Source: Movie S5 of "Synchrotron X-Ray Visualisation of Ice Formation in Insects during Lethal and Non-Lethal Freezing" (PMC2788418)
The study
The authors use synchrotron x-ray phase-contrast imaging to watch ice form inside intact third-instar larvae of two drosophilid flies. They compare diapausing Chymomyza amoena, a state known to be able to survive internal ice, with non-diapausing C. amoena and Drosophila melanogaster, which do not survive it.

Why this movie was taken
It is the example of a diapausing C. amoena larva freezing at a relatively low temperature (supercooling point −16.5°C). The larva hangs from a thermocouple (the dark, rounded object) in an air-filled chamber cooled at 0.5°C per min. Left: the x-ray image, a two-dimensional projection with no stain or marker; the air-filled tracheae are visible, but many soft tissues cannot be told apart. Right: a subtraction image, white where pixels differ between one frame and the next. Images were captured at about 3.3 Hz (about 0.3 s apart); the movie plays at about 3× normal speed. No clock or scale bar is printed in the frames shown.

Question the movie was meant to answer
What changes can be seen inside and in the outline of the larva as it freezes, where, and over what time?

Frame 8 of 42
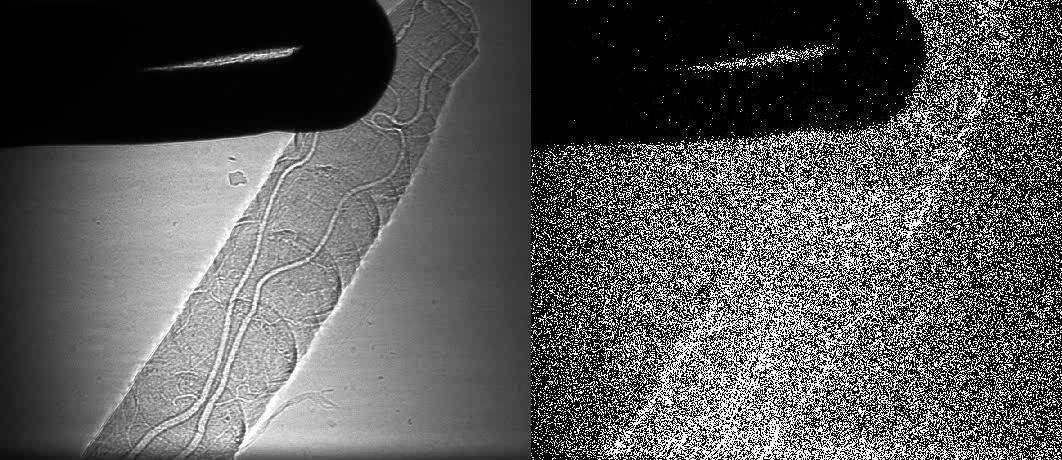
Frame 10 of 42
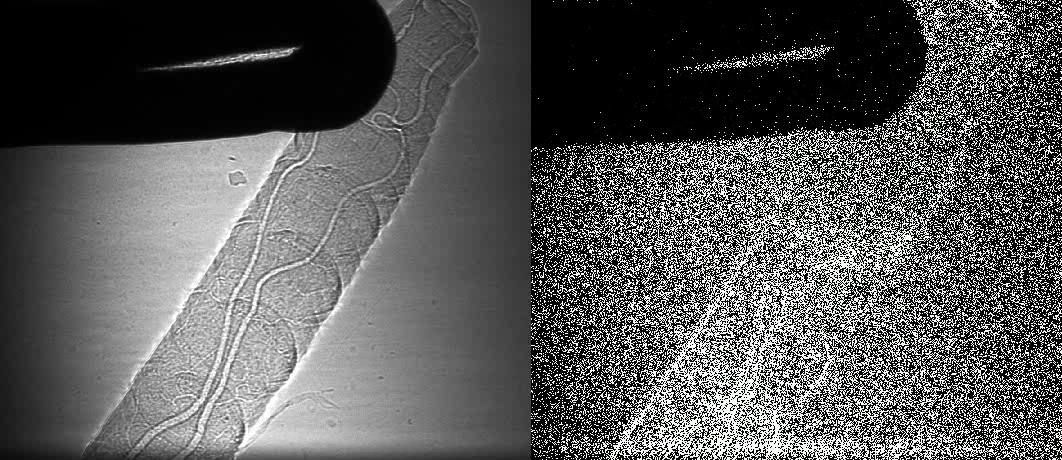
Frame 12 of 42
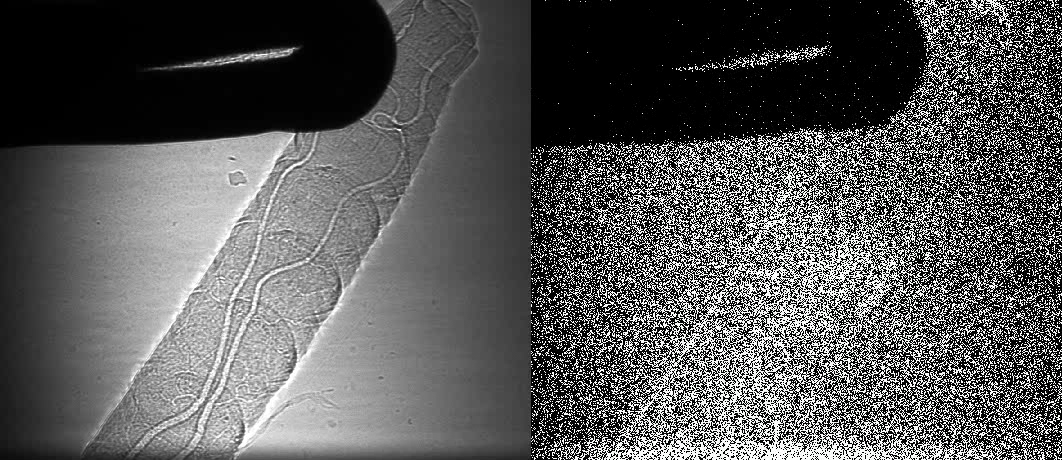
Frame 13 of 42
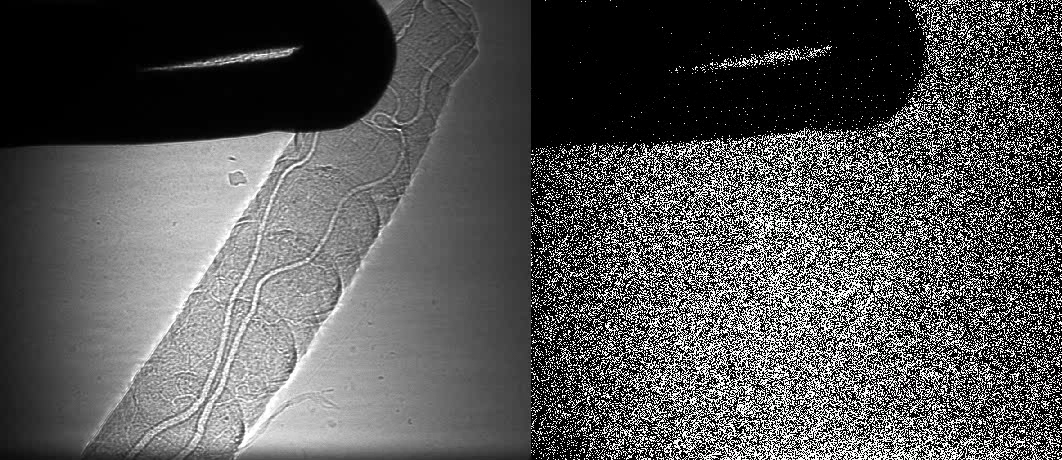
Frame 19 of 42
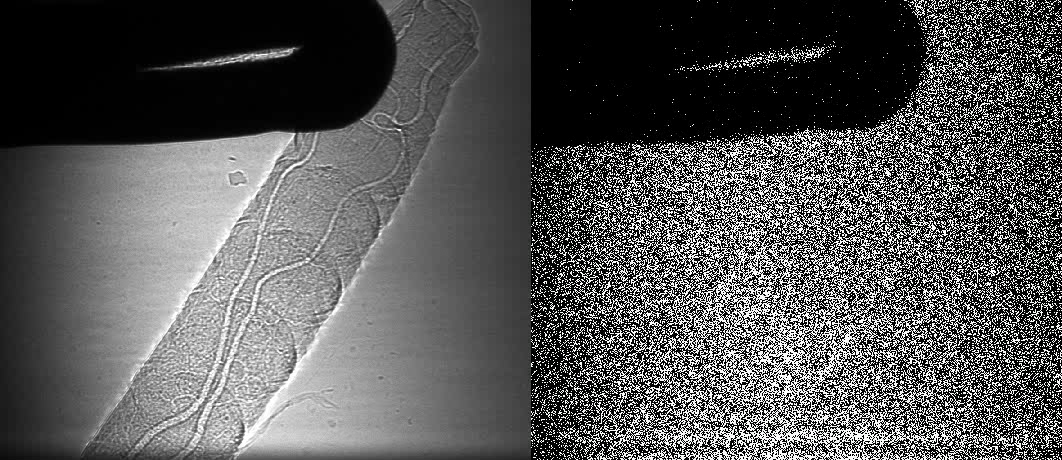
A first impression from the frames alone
A second, slow zone of tissue change follows the fast jump and travels away from the thermocouple. Seen: after the jump has died away, a faint band of change in the subtraction image stands at mid-body (frames 10-12), lies slightly farther on at frames 13-15, and reaches the far tissue by frames 22-25. Tissue behind it is quiet and granular. The background mentions no second stage. Known: a supercooled liquid freezes partly in a fast burst that warms it, and the rest freezes as heat is removed. Inference: the band is this second stage. It would mean that most ice in a deeply supercooled larva forms over seconds and in a set spatial order, not at the instant of the jump.

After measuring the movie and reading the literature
Larval freezing finishes outward from the thermocouple
In all three deeply supercooled fly larvae filmed, the sudden flash of freezing is followed by a slower zone of change that moves away from the metal probe and leaves still tissue behind, probably because the remaining water freezes as heat drains into the probe.

No temperature trace accompanies these movies and no insulating mount was filmed, so the cause below is inferred. The movement itself was measured.

When this larva freezes at -16.5 C, nearly everything seems to happen at once: between frames 4 and 6 the body jerks and turns granular. The first reader noticed that something slower follows. That is right. I divided the body into slices along its axis and measured change above noise. A zone of change moves from below the thermocouple to the far edge of view between about frames 9 and 29, with quiet tissue behind. The time at which slices fall quiet rises with distance (Spearman 0.986, 15 slices), at about 0.14 mm/s. It is in the authors' own subtraction panel and absent from air. It is a broad zone with a clear trailing edge.

It appears in 4 of 6 movies: all 3 deeply supercooled larvae (S5, S6, S7) and 1 of 3 that froze at -2 to -4 C (S4). S2 shows only a brief patch by the probe and S3 none. S7 is the most telling: the probe touches the body partway along, stillness spreads both ways, and tissue moves away from the probe on both sides while tissue at the probe stays put. In the three movies tested for motion, outward displacement stops once the zone has passed.

The order is not perfect. In S6 the zone fades past mid-body, while the tail tip stays active; there and partly in S7, motion is greatest near the zone and smaller farther out.

The simplest account is two-stage freezing. A burst warms the body to near its melting point, leaving slush; the remainder freezes as heat escapes, fastest into the metal probe. Water droplets on cold plates do this at a similar speed, and a rough conduction estimate gives about the observed distance. The zone looks slower in S4, but that is one larva, in uncalibrated pixels. Growth with the square root of time was not supported. That most ice forms in the slow stage is not shown: visible displacement is larger in the jump, though that includes whole-body shift. Mechanical settling is the main rival; it does not easily explain a travelling boundary or opposite motions on both sides of the probe.

The paper says ice formation continues throughout the animal, plots total duration, and regards front speed as not accurately measurable. In the text and Figs 3, 4 and 7 it does not describe this second front. Physically it is ordinary; in an intact insect I found no report. Comparing conducting and insulating mounts, with temperature traces, would settle the cause.

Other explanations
Residual body motion or mechanical settling about the probe as anchor, about 12%. For: much of the signal is sub-pixel displacement, and the probe is fixed. Against: the boundary of stillness travels (4 of 6 movies); tissue moves apart on both sides in S7; S6 has diffuse interior patches, not only edges (frames 15-21); S5 texture changes remain after registration. Expansion by ice would also cause motion, so the two overlap.
Front that replays nucleation and first spread, about 4%. Against: the jump covers the view in 1-3 frames and tissue is granular before the slow zone; in S5 and S4 first displacement is largest at the far end, though lever motion could produce that. The place of nucleation is not established here.
Thermal contraction, recrystallisation or solute redistribution with little new ice, about 4%. Against: mean displacement is outward, not shrinkage. Not separable by these images.
Noise, beam flicker or codec, under 1%: absent from air, present in the authors' own subtraction panel.

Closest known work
Nearest: PMC12289212 (opened at passages): supercooled water droplet on a cold substrate; fast recalescence, then a second-stage front moving from the heat sink at order 0.1 mm/s for 7-15 s. Same sequence, direction and order of speed. Differs: pure water, temperature measured. What is left as new is only the case: an intact insect larva, with the mounting probe as the apparent sink.
PMC6802181 (opened at passages): x-ray phase-contrast kymographs of freezing grape buds; outward tissue movement for minutes, centre to scales, outlasting the brief temperature rise. Same imaging and read-out; no fast burst followed by a sink-directed front in the passages read.
PMC6914373 (abstract only): potato leaf with two freezing events. PMC8300598 (abstract only): model of supercooled droplet solidification.
PMC2788418 (opened): the source.
Searches in checks found no intact-animal report, but cover open titles and abstracts only.

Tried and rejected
Automatic peak tracking in S4 gave stray peaks and a poor fit (r=0.49, slope 1.6 px/frame); the 3.3 px/frame quoted is read by hand. Power-law fits were unreliable (exponents 0.97-3.75). Left-panel air normalisation failed in some bins. The S6 air trace has an unexplained low value, 0.443. S6 left panel nearly repeats frames after frame 17, so its displacements are supporting only. S6 correlation over 17 bins was only 0.67: the 17th bin was below threshold, and the first 16 rise monotonically from frame 16.4 to 25.7. S3 was kept at every second frame, so a brief zone could be missed. The idea that authors mistook slow zones for nucleation was dropped: not tested.

